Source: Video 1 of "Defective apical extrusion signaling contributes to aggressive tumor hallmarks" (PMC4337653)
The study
The authors study extrusion, the process by which a cell is squeezed out of an epithelium, and test what the lipid signal S1P and its receptor S1P2 do in it, using cultured epithelial cells, zebrafish larvae, mice and human tumour sections.

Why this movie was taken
In a flat culture, a cell leaving on the basal side ends up under the layer and is hard to follow. In a three-dimensional cyst, the apical side faces the inner lumen and the basal side faces the surrounding gel, so cells can be followed on the outside. This is one cyst of HPAF II cells, a human pancreatic adenocarcinoma line, grown in Matrigel, with no apoptotic stimulus. Single panel, greyscale transmitted light, no fluorescent marker shown. The methods give a 20x lens and one image every 5 min for 12 h; the file has 73 frames, so the interval or length of this clip is uncertain. No clock or scale bar.

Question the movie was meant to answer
Do cells leave the cyst without a death stimulus, on which side, and what becomes of them?

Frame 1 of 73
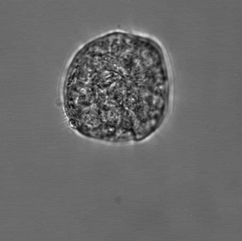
This cyst is a closed epithelium of HPAF II pancreatic carcinoma cells, with basal faces toward the Matrigel and apical faces toward an inner lumen. Cell-cell junctions hold the layer together, and cortical actomyosin keeps it under tension. In other epithelia, a cell that is dying or crowded out releases S1P, which activates S1P2 on its neighbours. Rho then drives contraction of an actomyosin ring around the cell, usually squeezing it out apically and closing the gap beneath. A live cell shed into a lumen generally dies for lack of matrix attachment and survival signals, whereas one leaving basally enters the matrix and might persist. The movie asks which way these cells go without a death stimulus, and what becomes of them.

For now the epithelium looks intact and cohesive: its basal surface is smooth and rounded, and no whole cell lies free in the surrounding gel. Tension and adhesion probably maintain that contour. A notch in the margin continues inward as a dark line, probably a boundary between neighbouring cells. One small, refractile round body sits at the basal edge; it could be a bleb, a fragment or an early protruding cell, and a single frame cannot decide. Overlapping cells obscure the lumen, so apical shedding would be hard to see here.

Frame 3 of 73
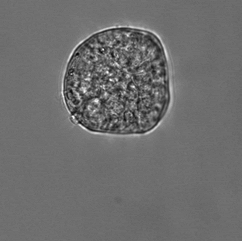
The epithelium stays cohesive and changes shape without losing a whole cell. The basal notch flattens over these frames, leaving a smooth margin where two cells probably met; junctional adhesion and cortical actomyosin tension could pull such a groove level, although the sharper edge suggests that a focus change contributes. Inside, the cells' boundaries and granular contents change from frame to frame, and several lines now converge near the middle. This may reflect cells shifting against each other or the whole cyst turning slightly, as cysts of other epithelia do in gel, but a different focal plane would look similar.

The small refractile body persists at the same basal site and now sits more clearly outside the contour, still attached or touching. It is much smaller than the surrounding cells appear to be, so a bleb or cell fragment is more likely than a cell being extruded. Basal extrusion is therefore not yet shown, and the lumen remains too obscured to exclude apical shedding.

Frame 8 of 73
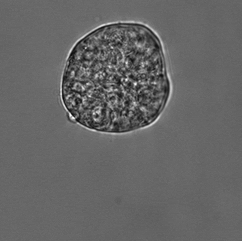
The epithelium keeps remodelling its basal surface and still loses no whole cell. The flattened, cornered margin opposite the top of the cyst rounds out gradually, while a shallow indentation with a low bulge below it appears on the side facing away from the small refractile body, only in the latest frame. The bulge probably means that one or a few cells are pushing outward, or that tension differs between neighbours; it is broad and continuous with the layer, so it is not yet extrusion.

Inside, a slit between two parallel lines sharpens, then fades within a few frames. It could be a brief cleft between cells or a piece of lumen, or simply a boundary passing through focus. Near the refractile body, a rounded profile becomes clearer, perhaps a rounded cell or a vacuole.

The cells inside turn together by about 10° between frames 1 and 8, so the cyst seems to rotate slowly in its gel, as mammary acini do during their development (PMC4686989). The refractile body stays small and attached at the same place on the outline and is not carried round, so it is probably held by the gel.

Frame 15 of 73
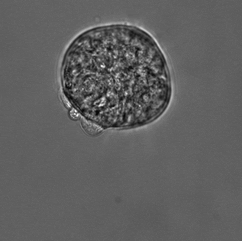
The epithelium now carries cell-sized material on its basal surface, the first good candidate for basal extrusion. Beside the small refractile body, the margin is smooth at frame 11, carries a low dome by frame 13 and a larger one at frame 14. By frame 15 the dome is a granular cap outside a continuous dark cyst border, still attached. If the cell left in these frames, its neighbours must have closed the layer beneath it quickly, probably by actomyosin contraction, though no ring is visible.

The alternative is strong. The refractile body becomes round, granular and more exposed, and a thin, elongated profile appears along the basal surface on its other side, all within the same one or two frames as the cap. From frame 14 the interior pattern also changes more from frame to frame than before. The cyst probably rolled out of plane, or the focus shifted, so the cap could be a cell that was already outside and came into view.

The cap has not fragmented, so nothing yet marks it as apoptotic. The refractile body now looks more like a small extruded cell than I first thought.

The earlier bulge on the far side flattened within a few frames, so it was transient shape change, not extrusion.

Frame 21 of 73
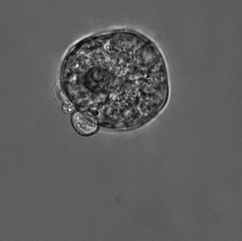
The candidate cell has come further out of the epithelium and rounded up, strengthening the case for basal extrusion. The granular cap persists from frame 15, looks flatter at frame 18, then becomes a rounded, sharply bounded body by frame 19 and keeps that form through frame 21. A cell freed from its neighbours' lateral pull would round up under its own cortical tension, perhaps helped by contraction of the cells beneath. Its size, granular contents and persistence make a simple bleb less likely, but it still touches and partly overlaps the cyst, so separation is incomplete. It has not fragmented, which favours a live cell without proving viability.

The small body and the elongated profile remain alongside. All three shift slightly together along the basal margin, consistent with a small turn or drift of the cyst.

Inside, a dark, rounded region emerges from frame 18 and gains concentric detail. It could be a rounded cell, a cell group or part of the lumen; focus may contribute, so apical shedding remains unresolved.

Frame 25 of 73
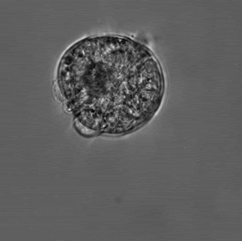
The basally placed cell persists but does not separate further. Its exposed cap shrinks, most clearly at frames 24 and 25, while the cyst border crosses it and a curved outline continues on the cyst side, probably its own far edge. Its outer edge hardly moves as the cyst shifts toward it, so the cell may be held by the gel while the cyst slides or turns over it. Overlap at different depths fits better than reabsorption, although the cell could still be joined to the layer. My reading of steadily increasing protrusion therefore needs softening: projection contributes to how far out it looks.

The cell stays smooth-edged and unfragmented, and its two neighbours remain. The cyst's angular far margin rounds up, suggesting its cells rebalanced tension and adhesion. On that side, blurred material appears outside the basal surface, perhaps another cell or debris out of focus. The internal dark region lost its concentric detail, so it gives no evidence of apical shedding.

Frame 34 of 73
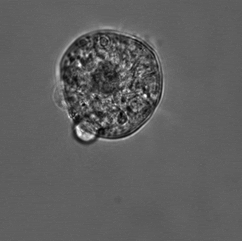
The epithelium keeps turning while the basally placed cell stays put beside it and rounds into a compact body. The interior turns a further 15° or so between frames 25 and 31, then nearly stops, yet the cell holds its place on the outline to within a few degrees, so it is probably anchored to the gel more firmly than to the moving layer. At frames 27 and 28 it is a low, pale cap almost continuous with the layer; from frame 29 it brightens and gains a dark rim, and by frame 33 nearly its whole round outline shows, partly over the cyst.

Cortical actomyosin tension could round it as its attachments weaken, though mitotic rounding or early death would look similar. Its edge is dark where the cyst's edge is bright, so it probably lies at a different depth from the cyst's widest section, and part of the brightening may come from that. The cell has neither blebbed nor fragmented, so its fate remains open.

The small body becomes harder to distinguish at the margin, while the pale elongated profile persists.

Inside, the dark region becomes rounder and nearly central, with radial lines beside it around frame 31. This favours a lumen surrounded by radially arranged cells, its contents perhaps secretion or shed material. No apical departure is visible.

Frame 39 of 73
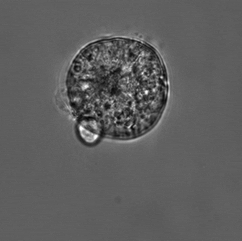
The epithelium reverses its turn and rotates about 25° back between frames 34 and 39, while the rounded cell again stays almost in place. A small ring-shaped vesicle or vacuole near the basal margin and a bright granule on the same side both move toward the rounded cell, while line-like boundaries on the far side shift the opposite way around the centre. That fits in-plane rotation, probably driven by cells crawling on the matrix. Having held its place under turns in both directions, the rounded cell is no longer carried with the layer and is probably held by the gel.

By frame 39 the cell's nearly complete dark rim encloses a compact body, and the cyst border crosses it without a visible gap. This strengthens basal extrusion with closure of the layer, though a thin attachment could remain. The cell stays unfragmented, but survival is unproven. The pale profile beside it persists. The central dark region, probably lumen, shows no apical departure.

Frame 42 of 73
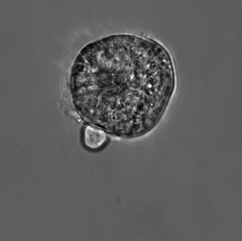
The rounded cell now moves out to the basal surface and comes to lie almost wholly outside the epithelium, the clearest support yet for basal extrusion. It still overlaps the layer at frame 39, but the overlap shrinks at frame 40, and by frame 42 the cyst border runs unbroken between them. The cell's outer edge moves into the gel while the cyst shifts slightly the other way, so real separation contributes, although a cell sliding around the cyst could also lose overlap. Continuous neighbours suggest the layer has closed, probably by junctional adhesion and actomyosin tension; no contractile ring is visible.

The cell remains flattened against the cyst, so adhesion or a thin tether may persist. It is refractile and has not blebbed or fragmented, consistent with a live cell, but it shows no spreading or migration yet.

Granules on the opposite side keep travelling around the margin, supporting continued cyst rotation. The small bright body and the pale profile stay beside the cell. No apical departure is visible.

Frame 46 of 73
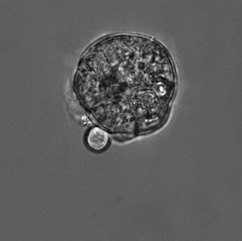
The extruded cell rounds up further while a second stretch of the basal surface begins to bulge beside it. The side of the cell pressed against the cyst is still flat at frame 43, but by frame 46 the cell is almost circular, touching the layer over a small area. Its cortical tension probably now outweighs its remaining adhesion to the epithelium. It has not blebbed, fragmented or spread, so its viability and migration remain unproven.

The new bulge is faint at frame 44 and a distinct low dome by frame 46, with a dark border continuing beneath it, much as the first cell looked around frame 15. It may be a second basal extrusion starting, or a cell carried into view by the turning cyst. A dark line meeting the margin nearby is probably a cell boundary.

Inside, a large round outline appears by frame 45, perhaps a rounded cell or vacuole, though focus may contribute. The small body beside the extruded cell looks more granular, favouring debris or a fragment. Apical shedding remains unresolved.

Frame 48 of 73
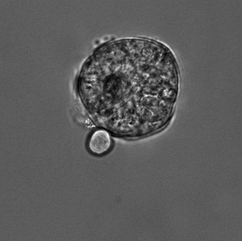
The epithelium smooths its basal surface again, so the second bulge did not become an extrusion. The dome beside the extruded cell is clear at frame 46, lower at frame 47 and almost level by frame 48, and the dark line next to it fades. No cell came out there, which weakens my suggestion of a second extrusion. Junctional adhesion and cortical tension probably pulled the surface level, although a cell turning out of view with the cyst would look similar.

The extruded cell stays outside, refractile and unfragmented. It changes from nearly circular to slightly oval, its long axis pointing away from the layer. That could be slight traction on a remaining contact or an early shape change, but it is too small to call migration. The cell, its granular neighbour and the cyst shift together, so it is not separating further.

On the far side, a few small dark round bodies appear at the basal surface only in frame 48. They could be blebs, fragments or debris coming into focus. The central dark region, probably lumen, looks more compact, with no apical departure visible.

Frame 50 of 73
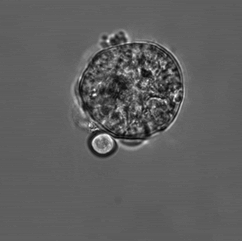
The epithelium bulges again beside the extruded cell, so I dismissed a second basal extrusion too early at frame 48. A thin crescent at frame 49 becomes a low, lens-shaped cap by frame 50, outside a continuous dark cyst border. A dark line meets the margin next to it, probably a cell boundary. A second cell may be starting to leave, although a flattened cell already outside and turning into view or focus would look the same.

On the far side, the small dark bodies become a distinct cluster protruding from the basal surface. Their grouping suggests a cell that blebbed or broke into apoptotic bodies, but no intact cell was seen there first, so debris carried or focused into view remains possible.

The first extruded cell stays refractile and unfragmented in contact with the layer. It loses its outward elongation and becomes rounder, which argues against the start of migration. No apical departure is visible.

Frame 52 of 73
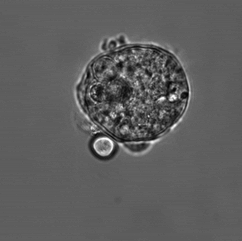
The epithelium again has a cell-sized dome on its basal surface beside the extruded cell, strengthening the case for a second basal extrusion without settling it. The cap thins at frame 51, then by frame 52 projects further than before, granular and outside an unbroken cyst border, as the first cell did around frame 15. This stop-and-go protrusion could reflect neighbours contracting beneath a departing cell, but a cell already outside and turning into view would look similar. Much of the interior changes between frames 51 and 52, so a shift in focal plane or cyst turning probably contributes.

On the side beyond the pale profile, the layer shows a small dark swelling at frame 51, then an outer crescent along a second, inner contour, perhaps a flattened cell on the basal surface or overlapping cells. Rounded profiles inside it may be cells or vacuoles.

The first extruded cell stays round, refractile and unfragmented, and still touches the layer. The far-side cluster remains as separate small bodies, still favouring debris or apoptotic fragments. Apical shedding remains unresolved.

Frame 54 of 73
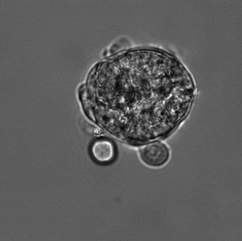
The epithelium now pushes a second whole cell through its basal surface, making two good candidates for basal extrusion without an added death stimulus. The low cap at frame 52 becomes a broad, rounded body at frame 53 and an almost complete circle joined by a narrower contact at frame 54, while the cyst border stays continuous beneath it. This abrupt exit after stop-and-go bulging fits neighbours contracting under the cell until it slips free and rounds up, but no ring is visible. The cell also shifts along the margin away from the first one, farther than the cyst itself moves, so sliding or turning into view may contribute.

It is granular, smooth-edged and unfragmented, suggesting an intact cell, though not proving viability. The first cell stays round and refractile, without migrating.

Beyond the pale profile, the outer crescent separates more clearly from the inner contour, perhaps a third cell emerging or overlap. The far-side cluster now includes a smooth, pale dome, making debris alone less certain. Apical shedding remains unresolved.

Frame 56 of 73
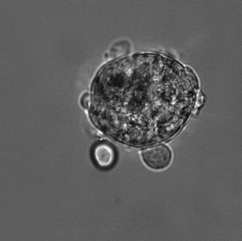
The epithelium holds its two extruded cells outside its basal surface while its remaining outline becomes more irregular. The second cell stays granular, smooth-edged and intact, but presses against the unbroken cyst border over a slightly broader contact, so residual adhesion probably still holds it. The first cell turns slightly oval again, as it did briefly before. Both cells shift with the cyst, so neither is migrating away.

Beyond the pale profile, the long crescent shortens by frame 55 to a dome much smaller than the extruded cells. A flattened cell may be rounding up, but a bleb or part of a cell seen edge-on fits equally well, which weakens the case for a third extrusion. Opposite it, the margin swells into a shallow cap, with an irregular refractile cluster beside it by frame 56, perhaps blebs or fragments.

The interior pattern changes abruptly as these profiles appear, so the cyst may be turning out of plane or the focus may have shifted. The new dark regions therefore do not establish apical shedding.

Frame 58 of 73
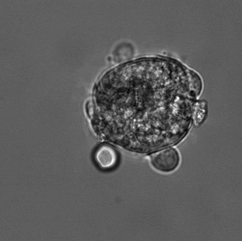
The epithelium now bulges strongly on the side opposite the small dome, where a third basal extrusion may be starting. The shallow cap there is still low at frame 57, but by frame 58 it is a broad, smooth lobe set off by a notch holding a small dark body. Neighbours contracting beneath a departing cell could push it out this way, though the lobe remains broadly joined to the layer and could flatten as earlier bulges did.

Next to it, the refractile cluster brightens at frame 57, then gathers into a granular, dark-rimmed body at frame 58. A dying, shrunken cell or debris fits better than a healthy extruding cell, but no death marker is available.

The pale dome on the far side becomes nearly circular, making a rounded cell outside the layer more likely, though it is out of focus. The small dome flattens, further weakening it as an extrusion. Both extruded cells stay intact; the second shifts slightly farther from the first along the layer, without clear migration into the gel.

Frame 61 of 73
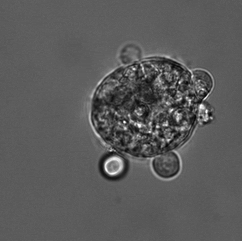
The epithelium pushes the third candidate cell further out through its basal surface. The lobe at frame 58 deepens at frame 59, gains a sharper shoulder at frame 60, and by frame 61 is a rounded, cell-sized body with a narrowed base. Unlike earlier bulges it does not flatten, which fits neighbours contracting around a departing cell. Granular contents still overlap the cyst at its base, so closure beneath is not established. The small dark body in the notch becomes a ring-like vesicle that now overlaps this base, perhaps a bleb or vacuole.

The adjacent refractile body becomes ragged and breaks into bright and dark granules, strengthening the reading of a dying cell or debris; not every cell outside the layer looks healthy.

The second extruded cell rounds up and its contact narrows, suggesting weakening adhesion. The first stays compact and intact, without spreading. The small dome opposite merges into a smooth margin, so no extrusion was completed there. Interior profiles shift too much to assess apical shedding.

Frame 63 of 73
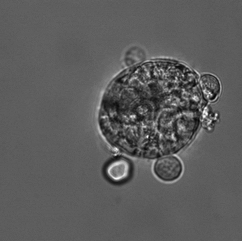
The epithelium has now almost completely expelled the third cell through its basal surface. The cell's broad base narrows at frame 62, and by frame 63 a dark cyst border runs between the layer and a nearly complete round outline. That order fits neighbours drawing together beneath the cell while its own cortical tension rounds it up, though no contractile ring is visible and contact remains. It stays smooth-edged, with bright granules gathered at one end, so it looks intact but not proven viable.

The body beside it breaks further into a cluster of small, round fragments, strengthening the reading of a dying cell or its debris. The two outcomes sit side by side on the basal surface.

The first cell becomes slightly angular without changing its outer size, and it sends out no protrusion, so this is not clear spreading. The second remains round. On the far side, the pale, out-of-focus round body also persists, probably a fourth cell outside the layer. The cyst narrows as its far margin moves inward, consistent with losing cell volume or turning. Curved internal boundaries sharpen, probably rounded cells or vacuoles; apical shedding remains unresolved.

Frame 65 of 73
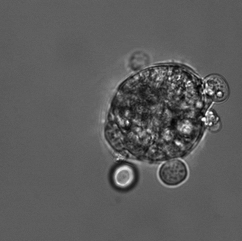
The third cell stays at the basal surface but changes its state: by frame 65 its projected area is about a third larger than at frame 63, and a bright round vesicle or vacuole stands out among granules crowded at its base. It may be swelling or vacuolating, perhaps under stress. Its edge turns from bright to dark at frame 64, so it also shifted in depth, and part of the enlargement could be more of the cell coming into view. The cyst border beneath it is less distinct than at frame 63, so closure there is not settled. A straight strand, clear by frame 65, links its base to the fragmenting body, probably a membrane tether or retraction fibre.

That body gains a smooth, pale dome beside its granules, which fits a blebbing, dying cell better than loose debris.

The first cell loses its corners but stays slightly oval, with no protrusion, so its angular shape gives no sign of migration; the second stays intact. Near the first cell, an inner dark contour now sets off a granular, lens-shaped region within the cyst margin, perhaps another cell beginning to leave, or overlap. The curved internal boundaries vanish, and apical shedding remains unresolved.

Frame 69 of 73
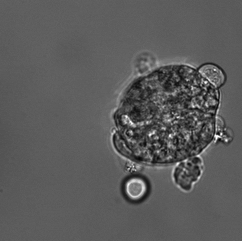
The second extruded cell abruptly loses its smooth, round form. It is circular at frame 65, throws out lobes by frame 66 and keeps reshaping them through frame 69, without moving clear of the cyst. Its cortex is probably contracting hard and detaching locally from the membrane, so pressure drives out blebs. Apoptosis is likely, but bleb-based motility or blebbing during division would look similar; it has not broken apart, so its earlier intact look did not settle its fate.

The first cell stays smooth and unfragmented and now comes away from the layer: a gap opens from frame 68, exposing the granular body between them. It also follows the cyst's general drift, so this is detachment rather than clear migration.

The third cell loses its obvious vesicle and sits against a clearer cyst border, supporting closure beneath it. It shifts along the basal surface away from its dying neighbour, most abruptly from frame 66 to 67, and by frame 69 their separation has grown by more than half; the strand between them disappears. Crawling along the surface could do this, but the cyst rolling beneath it would carry it the same way. Near the first cell, the lens-shaped region becomes a notched crescent, perhaps a fourth cell leaving the layer or one flattened on the surface.

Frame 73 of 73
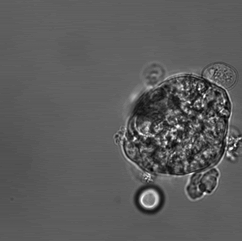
The third extruded cell now swells further and loses its optical density. It enlarges mainly between frames 69 and 71, by roughly a fifth in projected area, and its dark rim then pales, leaving a thin-walled oval of scattered granules by frame 73. Water entering through a failing membrane would dilute the cytoplasm this way, so necrotic death is likely, though flattening or defocus could contribute; the adjacent cyst border stays sharp and unbroken, supporting closure. Its intact look at frame 63 therefore did not predict survival.

The second cell keeps reshaping its blebs, ending as two broad lobes around a small dark body. Apoptosis remains likely, but late division is not excluded. The first stays smooth, keeps its size and remains separated from the layer, drifting with the cyst. The far-side round body also persists, too far out of focus to judge.

The notched crescent merges into a smooth margin, so that cell did not leave; small vesicles appear beside it.

Overall, the movie supports basal exit without an added death stimulus, but with mixed fates: at least one cell stays smooth, others probably die, and none clearly migrates into the gel. Apical shedding remains unresolved.

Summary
This HPAF II cyst is a closed epithelium whose cells hold together through junctions and cortical tension, with basal surfaces facing the gel. In other epithelia, S1P acting on S1P2 triggers neighbours to contract and squeeze a cell out (PMC7349681); this unlabelled movie shows neither signal nor ring. Times are frame numbers because the interval is uncertain.

The layer loses no whole cell at first. The cyst rocks in its gel: its interior turns about 15° one way by frame 16, about 40° the other way by frame 31, then nearly 40° back by frame 43. A first cell caps the basal surface by frame 15, rounds up at frames 29–34, lies almost wholly outside by frame 42 and separates from frame 68. A second bulges, flattens and bulges again at frames 44–52, then emerges at frames 53–54. A third lobes out at frame 58 and is nearly expelled by frame 63, beside a fragmenting body. On the far side, a cluster of small bodies (frames 48–53) gives way to a round, out-of-focus body, probably a fourth cell outside, whose exit was not seen. The main border remains cohesive, suggesting that gaps close. From frame 48 the cyst shifts by about half its diameter together with these bodies; whether it crawls or the gel slides is unclear. Late on, the second cell blebs (frames 66–73), and the third enlarges from frame 65, then swells further and pales (frames 70–73), while the first keeps its size and smooth outline.

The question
The movie answers partly. Cells probably do leave without an added death stimulus, and the visible exits are basal: frames 13–42 for the first cell, 50–54 for the second and 58–63 for the third. The first cell appears at frames 13–14 just as two other bodies come into view, so it may already have been outside; the second and third are followed through their bulges, though turning could contribute. Spontaneous death before exit cannot be excluded. Apical shedding is unresolved because the lumen is obscured, so this is not evidence that exit is only basal. Fates are mixed: the second probably dies or blebs, the third probably lyses, and the first stays smooth without proven viability, its strong contrast partly reflecting depth. None spreads or clearly migrates into the gel.

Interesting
First, the second cell's bulge advances and retreats before a quick exit (frames 44–54). Extrusion may be reversible until adhesion or a contractile threshold gives way. Confidence is moderate to low, because turning could mimic it. Three-dimensional imaging of membrane, E-cadherin and myosin, with Rho-kinase inhibition, would test this.

Second, the third cell leaves beside a deteriorating body (frames 57–63), then shifts along the surface away from it while swelling (frames 65–73). A dying cell might signal to neighbours or locally weaken the matrix, but one pairing may be chance. Confidence is low. Mapping exits against caspase reporters in many cysts, and killing single cells by laser with or without S1P2 blockade, would test it.

Third, the epithelium turns one way and then back while the first cell holds its place to within about 10° (frames 23–43), before it comes clear of the layer. Release from neighbours may leave that cell anchored to the gel, or the repeated shear may help free it. Confidence is high for the turning and low for its role. Tracking labelled nuclei and gel beads, then blocking rotation through integrins or Rac, would separate these.

